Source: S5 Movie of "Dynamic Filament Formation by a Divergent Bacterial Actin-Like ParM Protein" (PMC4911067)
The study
The authors put parts of the parMRC partitioning system of the Staphylococcus aureus plasmid pSK41 into the rod-shaped host E. coli, on two plasmids, and use fluorescence microscopy to examine how ParM polymers behave in living cells. ParM is an actin-like protein; ParR is a DNA-binding protein that binds the centromere-like DNA repeats parC.

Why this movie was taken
It is one of a set in which different parts of the system are supplied alongside ParM-YFP. Here E. coli DH5α cells carry pSK9026 (ParM fused to yellow fluorescent protein) and pSK9093 (parC plus ParRN, only the first 52 amino acids of ParR, which can bind parC but lacks the C-terminus thought to recruit ParM). Grey/white signal is ParM-YFP; cell outlines are not shown. Single panel, many cells in mid-logarithmic phase on an agarose pad, 100x objective. One image every 10 s for 5 min (31 frames), aligned to correct xy drift. No clock or scale bar; scale not stated.

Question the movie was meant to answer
How do ParM-YFP structures behave over time when parC and a ParR lacking its C-terminus are present?

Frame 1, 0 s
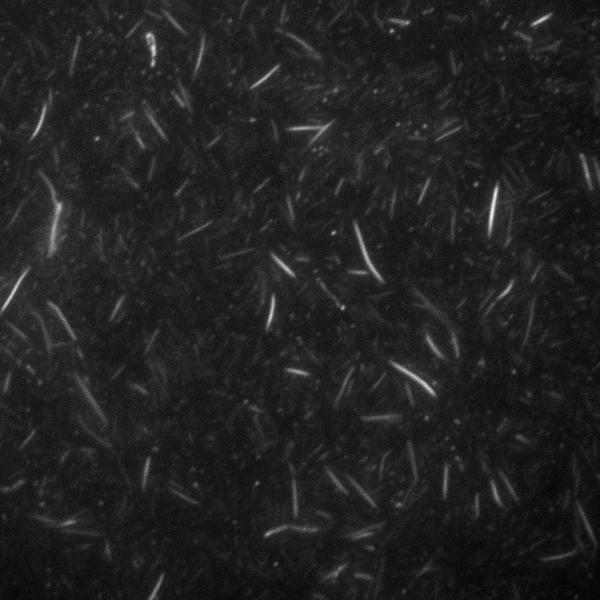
The parMRC system keeps a low-copy plasmid from being lost at division. ParR coats the parC repeats to form a complex that normally recruits ParM. ParM, an actin-like ATPase, then polymerises, and in the related R1 system filament growth between two such complexes pushes the plasmids toward opposite cell poles. Here that link should be cut: ParRN can still sit on parC but lacks the tail thought to recruit ParM. The experiment asks how the polymers behave when the DNA complex is present but probably cannot engage them.

At the start, ParM-YFP is already polymerised in many cells, as slender straight or gently bowed filaments, so assembly evidently does not need full-length ParR. The brightest are probably bundles, which the optics cannot resolve into single filaments. Their bowed shape suggests stiff polymers fitting along the cell's long axis, although cell outlines are not visible to confirm this. Other cells hold dimmer filaments or compact foci, which could be short polymers, aggregates or filaments seen end-on. The range of brightness suggests uneven ParM-YFP levels or bundling, with some dim structures merely out of focus. One frame cannot tell whether these polymers are growing, shrinking, treadmilling or static.

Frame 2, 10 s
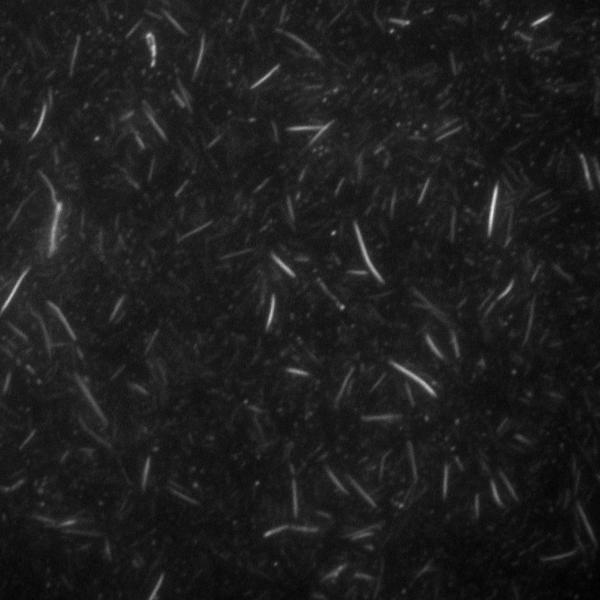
The ParM-YFP polymers held steady over these 10 s. The bright bundles keep their lengths, bends and positions, with no clear growth, shrinkage or breakage, and most compact foci also stay in place. One bright elongated focus, probably two small assemblies side by side, swings to a new angle, so at least a few short ParM structures can move while the bundles do not. Other dim structures differ no more than noise or a small focus change would produce.

R1 ParM filaments are dynamically unstable in vitro: without ParR-parC to stabilise them, they can switch to rapid shortening within tens of seconds. No such collapse is visible here, so any disassembly of these bundles is either slow or rare. Lateral bundling probably helps, since a filament losing subunits inside a bundle would barely alter its outline. Stationary ends rule out a bundle treadmilling forward as a unit, but not subunit exchange at each end or staggered turnover of filaments hidden inside it. Ten seconds is also too short to exclude slower turnover.

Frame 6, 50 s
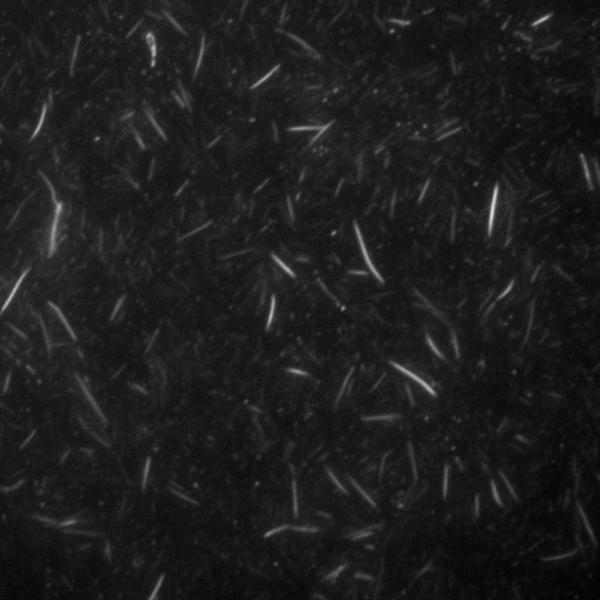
The ParM-YFP polymers remain essentially static for another 40 s. The bright bundles keep their lengths and curvature, with no lasting elongation, shortening, breakage or sliding, and many dimmer filaments can also be followed unchanged. This strengthens the earlier inference: R1-type collapse, known to run its course within tens of seconds, is not happening to the visible polymers, even though ParRN probably cannot recruit ParM to cap or stabilise their ends. Stability therefore probably comes from the ParM assembly itself, through bundling, slow ATP hydrolysis or slow subunit release, perhaps helped by the YFP tag or high expression.

Most traceable compact foci also stay put. Small free oligomers would diffuse across a cell in seconds, so these are more likely larger assemblies, or ones held by the crowded cytoplasm. The focus that swung at 10 s is the exception: by 40-50 s it is resolved as two spots that have moved apart, beside another focus that does not move. Its parts are probably small assemblies jostling within one cell. Without a bleached or otherwise marked segment, balanced subunit exchange remains possible, and very short-lived polymers between frames would be missed.

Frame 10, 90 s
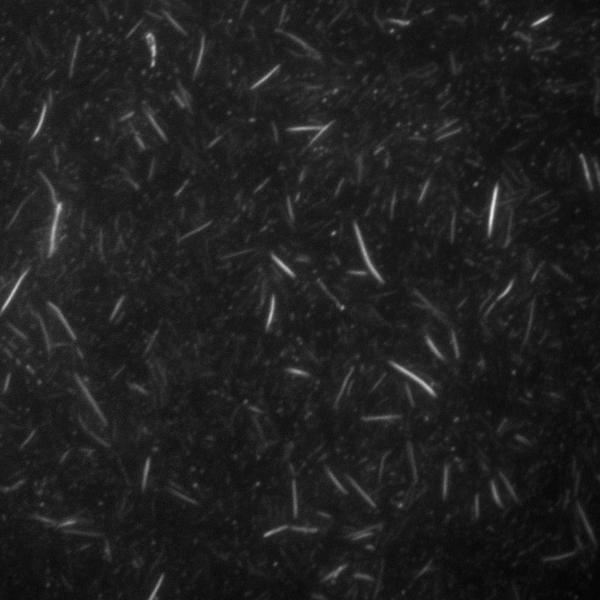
The ParM-YFP polymers stay stable for another 40 s. The bright bundles keep their ends, bends and approximate signal, so neither net subunit gain nor net loss is detectable. Some filaments and foci have begun to soften while others sharpen, without changing length, so a slow focus drift explains these changes better than turnover. Purified pSK41 ParM has been reported to lack R1-type dynamic instability, so this persistence may reflect the protein itself rather than only the YFP tag or overexpression.

Bundles that touch or cross at an angle do not zip together, although ParM appears prone to bundling; they probably lie in neighbouring cells, separated by their envelopes. The bundles also neither pivot nor slide, consistent with confinement in narrow rod-shaped cells. One dim filament keeps a bright focus at its end throughout. This could be a small aggregate or a chance overlap; since ParRN-parC is unlabelled, the focus cannot be read as a plasmid complex, and it shows no sign of being pushed.

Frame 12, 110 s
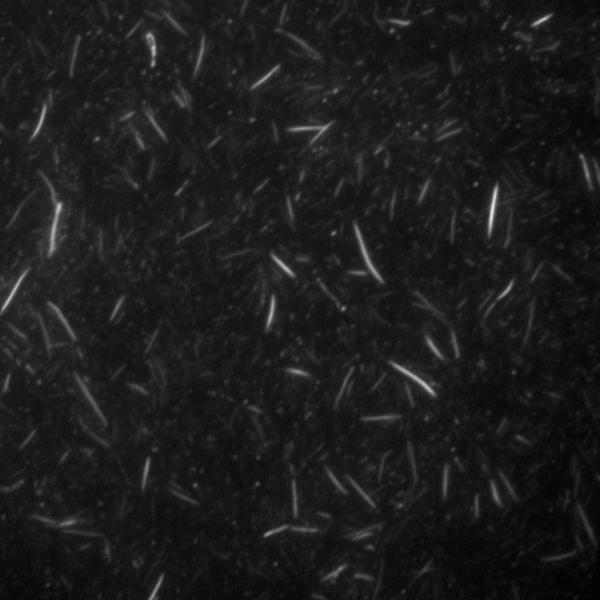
The ParM-YFP polymers remain stable for another 20 s, with no visible net assembly, disassembly or transport. The bright bundles keep their ends and bends. The dim filament with the focus at one end has become slightly fainter at most, without shortening, so bleaching or a small focus shift explains it better than subunit loss from an end.

The long bowed bundle has now held the same curve for nearly two minutes. A stiff polymer would tend to straighten if free, so the bend is probably imposed by the cell envelope or locked in by contacts between filaments in the bundle. Host growth should contribute little: E. coli doubles over tens of minutes, so a cell would lengthen by only a few percent in this time. The stability cannot be credited to ParRN-parC from this movie alone, since that would need the matching cells without it.

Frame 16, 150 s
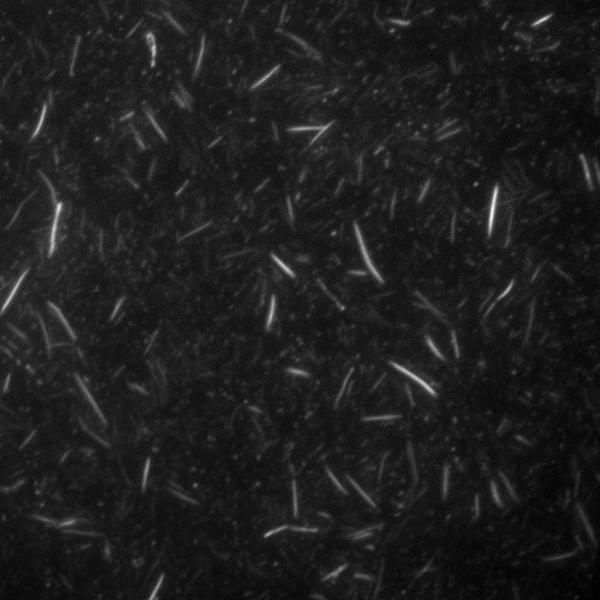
The ParM-YFP polymers again show no net assembly or disassembly over these 40 s, and no new filament clearly appears in the spaces between them. The long bowed bundle and its bright neighbours keep both ends. The focus at the tip of the dim filament looks slightly weaker, but the filament does not retract, so bleaching or a small focus shift still explains it better than subunit loss.

Holding steady for 150 s now limits the rate. If the ends have moved by less than the optical resolution, roughly a quarter of a micrometre, net growth or shrinkage is below about 2 nm per second, or around one subunit per second. Purified R1 ParM loses tens of subunits per second when it collapses. The lack of both new and vanishing filaments suggests that polymer and free ParM are near balance, or that exchange is very slow. Uniform labelling cannot tell these apart.

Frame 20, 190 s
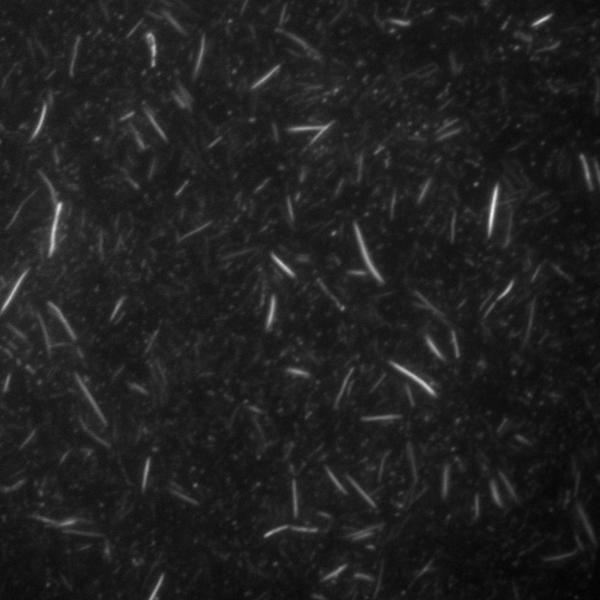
The ParM-YFP polymers remain stable through 190 s, with no net growth, shortening, breakage or movement of the bundles: the long bowed bundle and its neighbours keep both ends, and the dim filament still carries its tip focus.

This argues against treadmilling at the level of whole bundles. In an unanchored treadmilling filament, both ends advance together while the subunits between them stay put. If a cell pole blocked the growing end, the polymer would slide backward instead. Neither is seen. One bright bundle that tapers into a thinner, dimmer strand keeps this uneven profile in place, so neither its lattice nor its component filaments appear to slide. A narrow dip between the bright and dim parts means they could instead be two bundles lying end to end, in which case each is separately immobile. Balanced exchange at each end, or staggered turnover of filaments hidden within a bundle, remains possible. The rate limit from 150 s likewise applies to the bundle's outline, not to every filament inside it.

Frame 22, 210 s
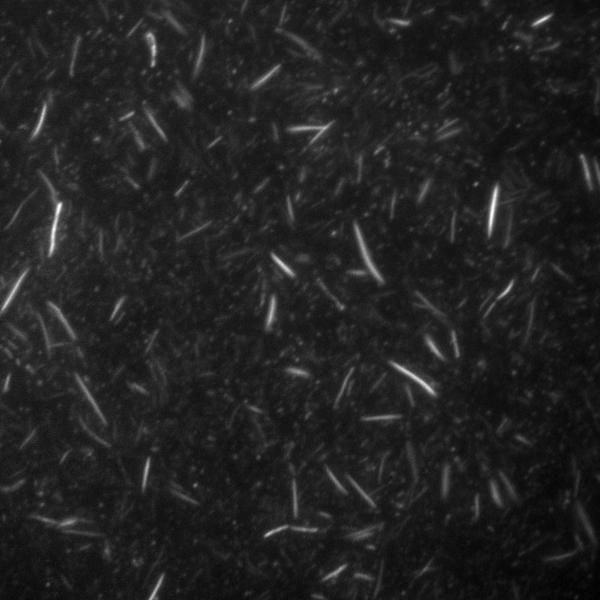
The ParM-YFP polymers remain stable for another 20 s, with no visible net assembly, loss, breakage or sliding. The long bowed bundle and its bright neighbours keep their ends and curvature, and the tapering bundle keeps its thin strand. A faint forked structure near them looks slightly clearer, but its arms neither lengthen nor close together, so this is not evidence of new polymer or bundling.

The dim filament's tip focus is softer, while the filament keeps its length. Because the bright bundles have not faded to match and other dim structures blur or sharpen slightly, a small focus shift now seems likelier than the bleaching I offered as an alternative.

Without visible growth or sliding, these bundles show no sign of acting as a pushing spindle. That fits ParRN being unable to couple parC to ParM, but does not prove it, because the DNA is unlabelled.

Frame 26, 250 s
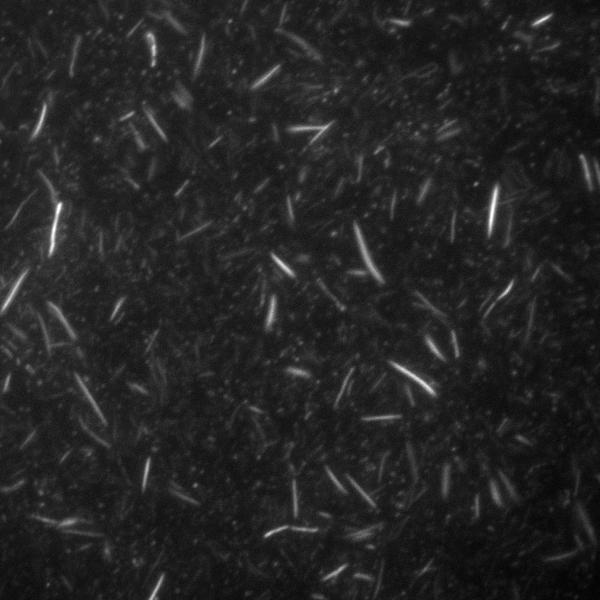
The ParM-YFP polymers show no net growth, loss, breakage or sliding between 210 and 250 s. The bright bundles keep their ends and bends, and the forked structure keeps its arms apart. The tapering bundle's thin strand looks more continuous, but it gains no length, so a slight focus change explains this better than subunits filling a gap.

After 250 s, the rate limit from 150 s tightens to about 1 nm per second, probably less than one net subunit every two seconds at a bundle's end. Such stable polymers could hold much of the cell's ParM in assembled form, leaving fewer subunits for new filaments; none clearly appears here.

A partitioning motor needs growth or turnover to move DNA. Intact ParR may therefore do more than attach plasmids: its missing tail may help make ParM dynamic. That is a guess, testable against cells with full-length ParR and parC.

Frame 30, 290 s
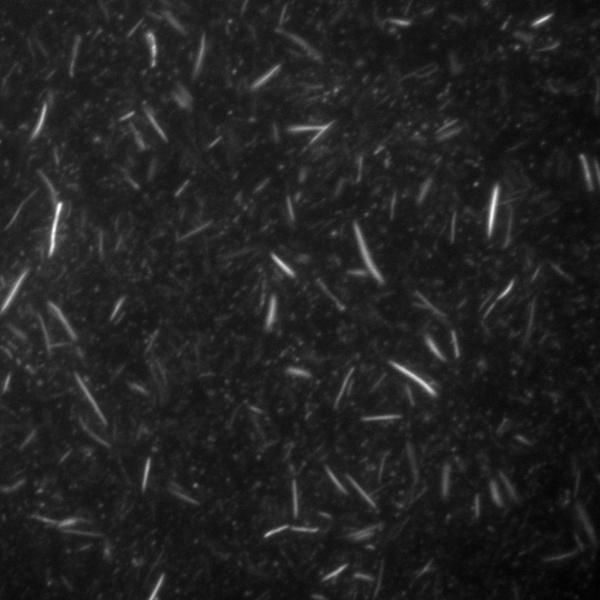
The ParM-YFP polymers stay assembled to 290 s, with no net growth, loss, breakage or sliding. The long bowed bundle keeps both ends, the tapering bundle keeps its thin strand, the forked structure keeps its arms apart, and the dim filament still carries its tip focus, though blurred. The mobile pair of foci has spread from nearly touching at 250 s to more than twice that spacing. It has come together and parted before, and no filament is visible between the spots, so jostling explains this better than pushing.

Having many cells in view adds to the evidence. About eighty polymers can be followed and none has collapsed in nearly five minutes. If collapse strikes at random, the typical lifetime is probably over an hour. That is longer than a typical E. coli generation in rich medium, so such bundles might persist until division and pass to one daughter or meet the septum, though no division is visible here.

With ParRN and parC, then, ParM-YFP forms stable structures rather than a visibly working motor. That fits a need for ParR's C-terminus, but this movie alone cannot separate its absence from ParM's own stability, the YFP tag or high expression.

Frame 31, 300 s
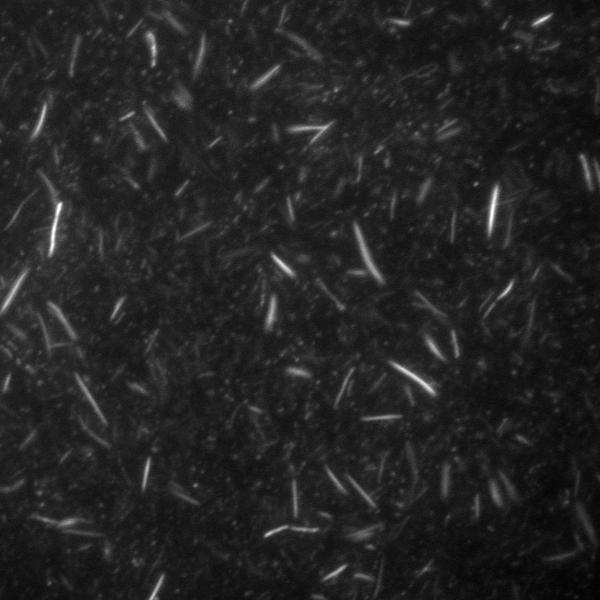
The ParM-YFP polymers end the movie as they began, assembled and static. Over the last 10 s the long bowed bundle, the tapering bundle and the forked structure keep their ends and shapes, and the dim filament still carries its tip focus. Small differences among the faint structures are no more than focus or noise.

Five minutes also tests the host. In rich medium, E. coli could lengthen by roughly 10-15% in this time and nudge its neighbours apart, yet the bundles have kept their positions relative to one another. The cells are therefore probably growing slowly on the pad, though their outlines are not visible. This qualifies my 290 s comparison with a rich-medium generation time: these cells may divide more slowly, and a sluggish metabolism could itself slow ParM turnover. Photobleaching a stripe across a bundle, in cells confirmed to be growing, would separate a truly inert polymer from balanced exchange.

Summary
In the parMRC system, ParR coats parC and normally recruits ParM, an actin-like ATPase. ParM filament growth or turnover could then move plasmids apart. Here ParRN can bind parC but probably cannot engage ParM. ParM-YFP nevertheless stands assembled in many cells at 0 s, as straight, bowed or kinked structures, the brightest probably bundles. From 0 to 300 s the bundles keep their ends, bends and positions. About eighty polymers can be followed: their median length change is close to zero and none collapses. No convincing new filament forms.

Some structures sharpen while others blur, a change that builds steadily from about 90 s without changing the polymers' extent, so the focal plane drifted and many brightness changes cannot be read as turnover. The dim filament's tip focus loses about a third of its peak brightness but is still there at 300 s with its total signal roughly unchanged, as defocus would produce. Bleaching is not evident. The exception to stasis is a small minority of compact foci that move. The nanometre rate limits assume optical resolution, and the lifetime over an hour assumes random collapse, so both are rough.

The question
With parC and ParRN present, ParM-YFP persists as stable, essentially immobile filaments or bundles for five minutes. The long bowed bundle and its bright neighbours match throughout. For visible structure dynamics, the movie answers clearly. For mechanism, its companion movies help. Cells without ParR and parC, or with parC alone, show the same kind of static straight or bowed bundles, and without ParR and parC a bleached segment stays dark for about three minutes. Cells with full-length ParR and parC instead show looped and punctate ParM-YFP that keeps rearranging between frames. One of those full-system movies uses the same ParM-YFP plasmid, so the YFP tag alone does not freeze ParM. The simplest reading is that ParM assembles and is stable by itself, and that ParR with its C-terminus, acting with parC, makes it dynamic; parC with the DNA-binding part alone does not. Whether ParRN was actually bound to parC, and where the plasmid lies, is not shown, and differing expression or host growth could still contribute. Balanced exchange within these particular bundles would need its own photobleaching test.

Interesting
1. A few compact foci are mobile while bundles are not. One pair swings round by 10 s, is resolved as two spots at 40-50 s, closes at 90 s, parts and closes repeatedly, and ends clearly separated at 270-300 s, beside a focus that stays fixed. They could be small free ParM assemblies jostling in one cell. Motion is well supported, its cause is not; faster imaging with labelled parC would test whether plasmids are involved.

2. Bundles hold bends and kinks for 300 s. The envelope may bend stiff polymers, or contacts between filaments may lock the curve. The stable shape is certain, the cause is not. A membrane label, and gentle lysis to see whether freed bundles straighten, would separate these.

3. A few structures look looped: a beaded hairpin whose open end fills in as it blurs, and a faint elongated loop already present at 0 s that sharpens by 250-300 s. Both changes fit focus drift. Loops are common in the companion cells with full-length ParR and parC, so these rare ones may be ParM along the cell edge or filaments folded at a pole, but overlap could mimic this. Confidence is low; super-resolution imaging with a membrane label would show their paths.

